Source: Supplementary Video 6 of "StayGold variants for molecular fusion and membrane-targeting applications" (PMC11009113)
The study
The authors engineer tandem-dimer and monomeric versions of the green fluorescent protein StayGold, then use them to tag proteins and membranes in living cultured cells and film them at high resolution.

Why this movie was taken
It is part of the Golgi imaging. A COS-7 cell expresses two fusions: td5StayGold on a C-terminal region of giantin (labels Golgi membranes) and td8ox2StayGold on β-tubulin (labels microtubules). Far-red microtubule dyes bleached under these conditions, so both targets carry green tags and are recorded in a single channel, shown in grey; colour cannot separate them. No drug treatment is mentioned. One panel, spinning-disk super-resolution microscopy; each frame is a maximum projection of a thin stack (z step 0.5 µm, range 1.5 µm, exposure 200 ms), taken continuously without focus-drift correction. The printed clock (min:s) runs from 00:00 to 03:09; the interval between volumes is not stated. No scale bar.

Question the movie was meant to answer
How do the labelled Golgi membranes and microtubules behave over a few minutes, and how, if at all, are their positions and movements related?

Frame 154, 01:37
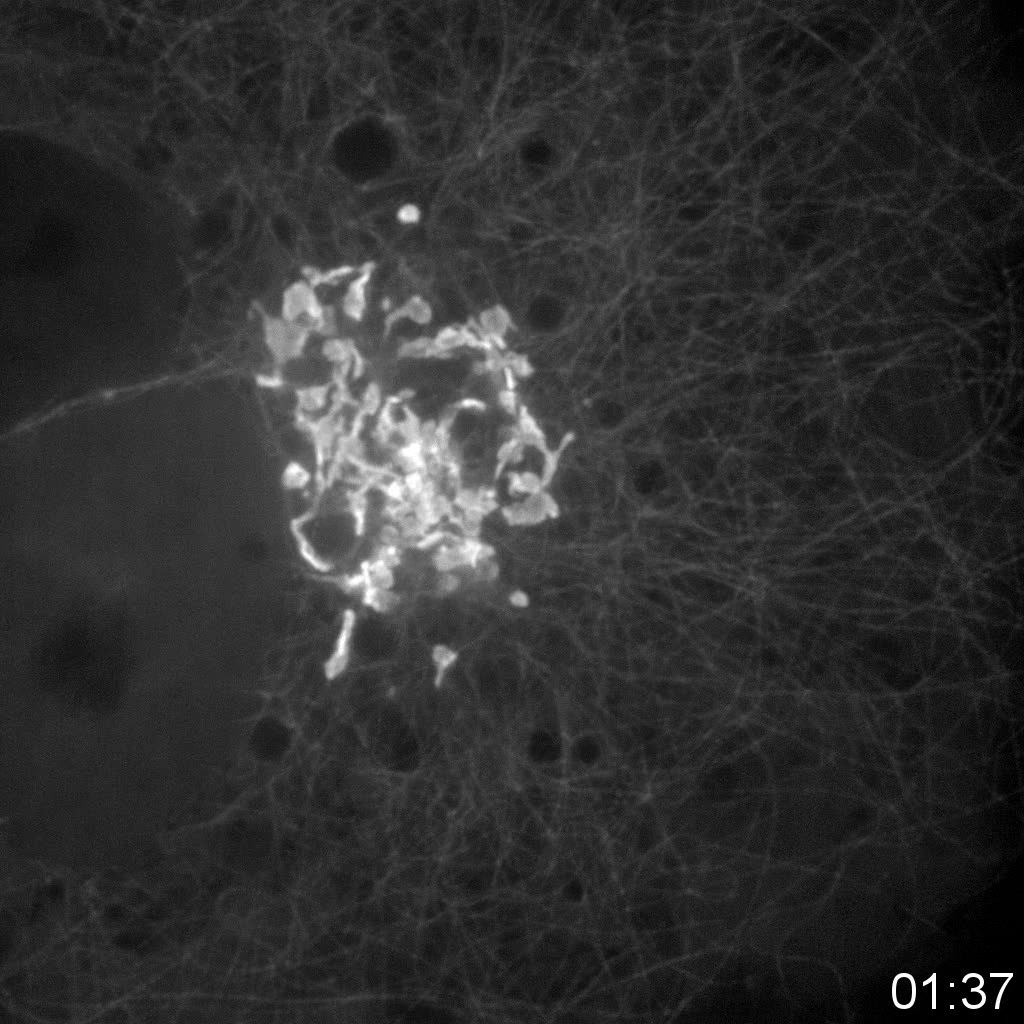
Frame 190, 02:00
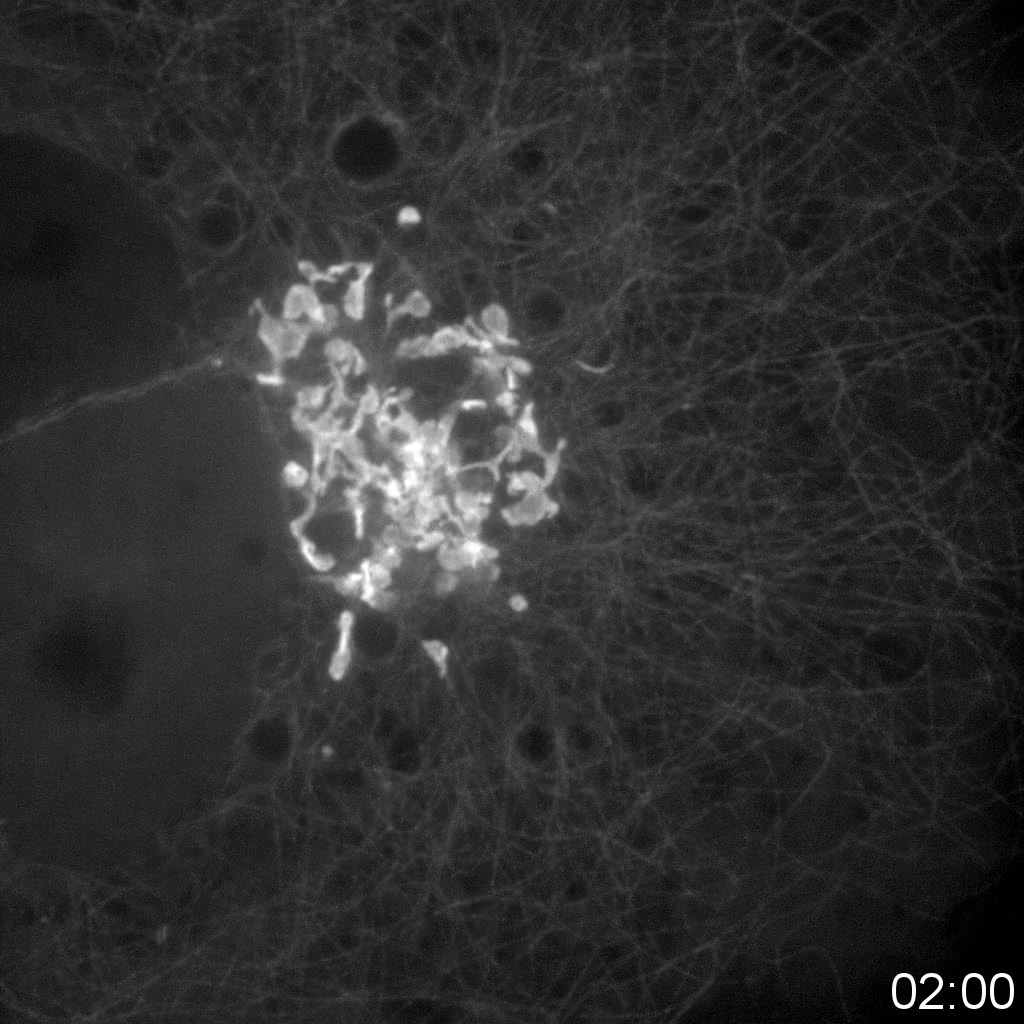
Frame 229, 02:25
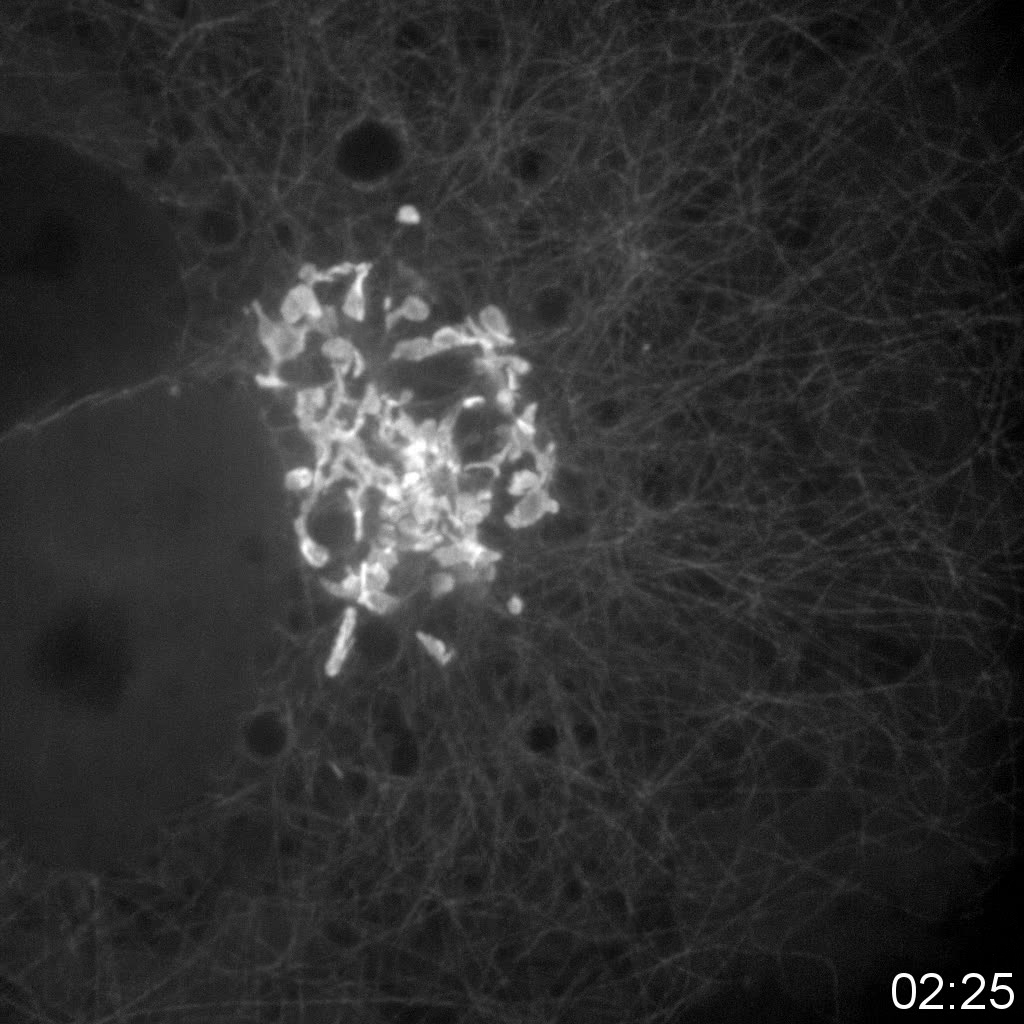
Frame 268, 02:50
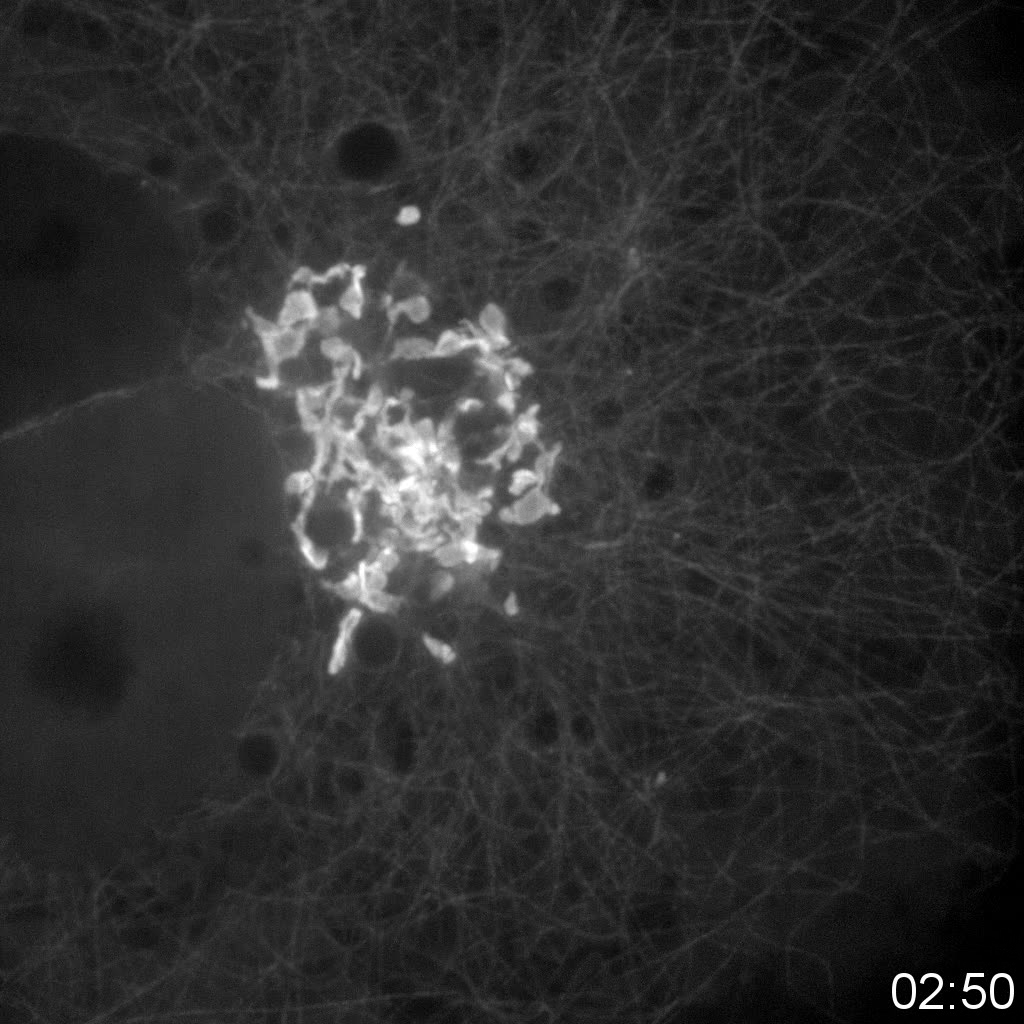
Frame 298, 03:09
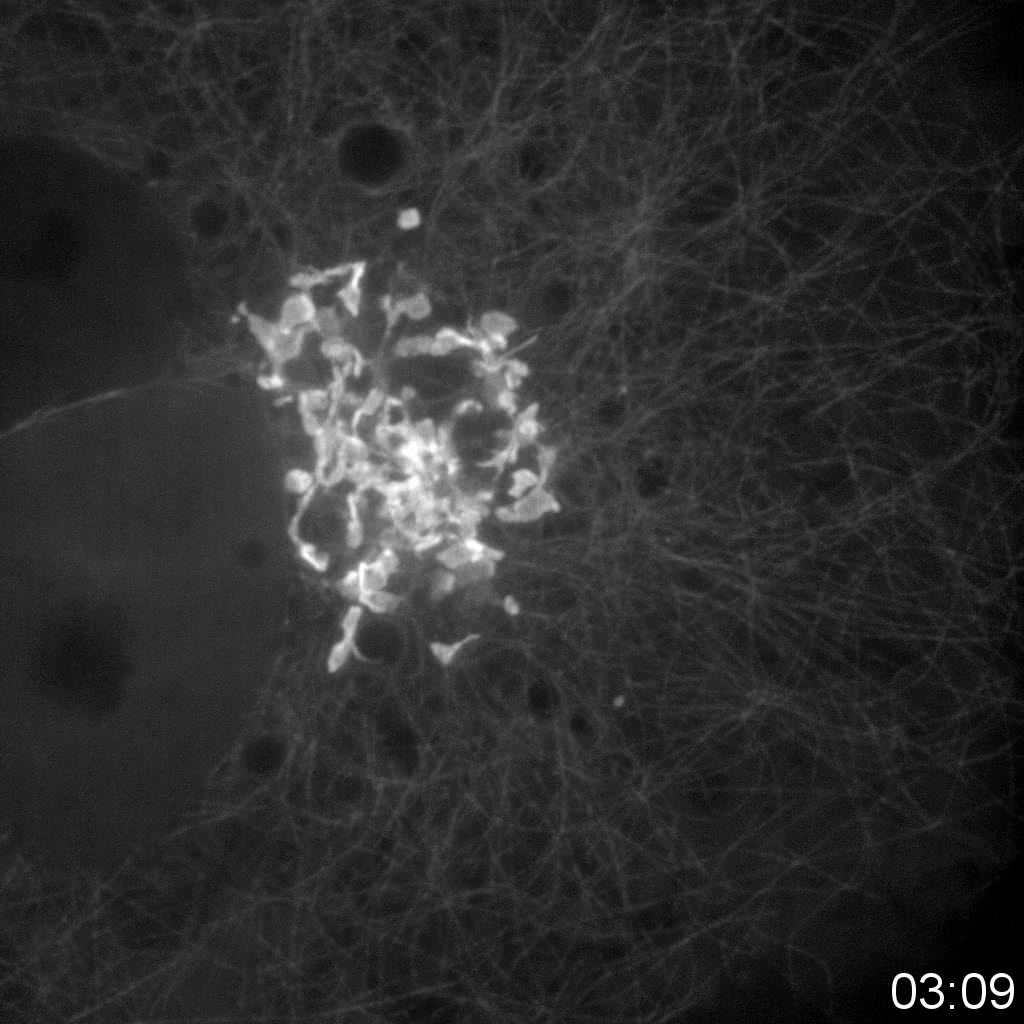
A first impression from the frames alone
Golgi link swap: the inner limb of the outer ribbon seems to leave one attachment, swing across an opening, bridge elsewhere as a three-way junction, and later let go. Seen: until about 01:41 the inner limb runs down toward the lower central mass. By 01:47 it ends as a forked arm pointing into the opening, and from about 01:52 it seems to reach the central mass. A straight thin tubule rises from this bridge to the upper ribbon at about 02:06–02:11 and is gone by 02:13. By 02:31–02:50 the bridge is a free fork again. Inference: ribbon continuity may be exchanged within tens of seconds, with transient three-way junctions like those of tubular ER, while the overall outline stays constant. Overlap in projection could mimic contact.

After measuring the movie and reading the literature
Golgi arm appears to bridge a gap, then retracts
In one living cell, a thin Golgi arm sprouted across a small opening, appeared to touch the central Golgi for about 25 seconds, sent out one fast side tubule, and then pulled back; whether the membranes truly joined could not be tested.

What could not be tested comes first. The movie is one colour and a maximum projection, so contact cannot be told from overlap, and membrane continuity, microtubule guidance and cause are untested. The one available substitute, asking whether arm and landing spot move together more while bridged, was inconclusive. Everything below is one event in one cell.

An outer piece of Golgi ribbon faces the bright central Golgi across a small dark opening. After the triplicated frames are reduced to 100 volumes about 1.9 s apart, the event is real but differs from the first description.

At the start the outer limb runs down to the lower central mass. By eye this link thins and is faint by frames 139-157. The measurement is less clear: its weakest point falls from 78 to about 40 to under 31, gradually, with an early dip to 41 and recovery. A clean release is not shown. Nothing then swings. At frames 163-166 a new branch sprouts from the kink, leaving the old end as a stub, so the three-way junction arises by branching. Its tip crosses the opening, slowing from about 0.17 to 0.02 um/s on an inferred scale, and the last visible gap closes at frame 184. For about 14 volumes, 25 s, the gap is filled; then it reopens at the central end and the arm stays as a shortening fork. A second measure agrees on the rise and fall but rises earlier and falls later by a few volumes, so it partly reads nearness.

While the gap is filled, a thin straight tubule grows from the arm at about 0.4 um/s over frames 199-208, extends about 3 um to near the upper ribbon, and loses its lower part within one volume. This looks like a tubular carrier pulled out and released, though microtubules share its colour.

Drift, brightness and arm width make a focus blink unlikely for the new arm, but not for the slow fading of the old link. In Video 5 the full sequence was seen in 0 of 1 movies; one Y-shaped arm seems to touch a neighbour and part again, by eye only.

The paper describes tubules leaving the Golgi, not links forming or letting go. The nearest paper opened, a review, already states that ribbon links form by tubules that elongate on microtubules, dock and fuse, in balance with cleavage. What is left is the timing of one apparent short-lived link and its side tubule. Raw z planes would be the first check; bleaching the outer piece before and during a bridge would decide.

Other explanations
1. Overlap in projection, without contact (about 23%). For: 1.5 um stack collapsed; no decisive coupling; bottleneck rises while a gap is still visible, so it partly reads nearness or haze. Against, none decisive: the tip slows at the edge of the mass, stays about 25 s, and the gap reopens at the same place.
2. Focus or z-shift making an existing bridge visible (about 5%). For: no focus-drift correction. Against: the tip advances rather than the whole arm fading in, width is steady, brightness is smooth and drift about 1 px. For the OLD link's slow fading this rival cannot be excluded.
3. A microtubule, not membrane, since both are green (under 2% for the arm; about 10% for the side tubule). Against for the arm: 61-88 grey levels above background and continuous with the Golgi limb. The side tubule, about 40 levels, grows from the bridge and vanishes base first, but colour cannot identify it.
4. Repeated frames or compression: not the cause; analysis used unique volumes and the event spans tens of them.
5. Effect of overexpressing a giantin fragment on Golgi shape: untested; the supplement argues for minimal perturbation.

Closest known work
Nearest, opened: PMC9263219 (review). It says ribbon links are in dynamic equilibrium between formation and cleavage, and that live imaging showed ribbon formation by elongation of tubules from donor stacks, driven by dynein and microtubules, that dock and fuse with acceptor stacks (citing Feinstein and Linstedt 2008; Bechler 2012; Cervigni 2015; not opened). Same: a tubule elongating to an apparent dock. Left as new: only the timing of one apparent link, its letting go after about 25 s, and one side tubule leaving from it, with fusion untested.
PMC6713163 (review, opened): prevailing model of tethering and fusing tubules giving stable or transient links, and an alternative 'linker compartment' model. No such time course in the passages read.
PMC2732982 (opened): tubules joining adjacent stacks need cPLA2alpha; no single-link time course in the passages read.
PMC4213061 (opened): speculates that some Golgi tubules keep ribbon architecture; passages read are fixed-cell counts.
PMC4530959 (not opened, search result only): Golgi-to-ER tubules carrying giantin, their fission and fusion.
From memory, leads only: Cooper et al. 1990 and Sciaky et al. 1997; title searches did not return them.

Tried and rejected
Motion coupling between arm junction and landing spot: not discriminating, 11 bridged and 13 free steps. Ridge contrast on the old link: contaminated, negative at v36. Path-bottleneck on the old link: no clean break, early dip at v12 equal to later values. Path-bottleneck on the new arm: disagrees with ridge contrast on the edges of the bridge by a few volumes. Mean images for a microtubule track beneath the arm: faint lines, no clear match. Video 5: by eye only. Event frequency was not estimated.

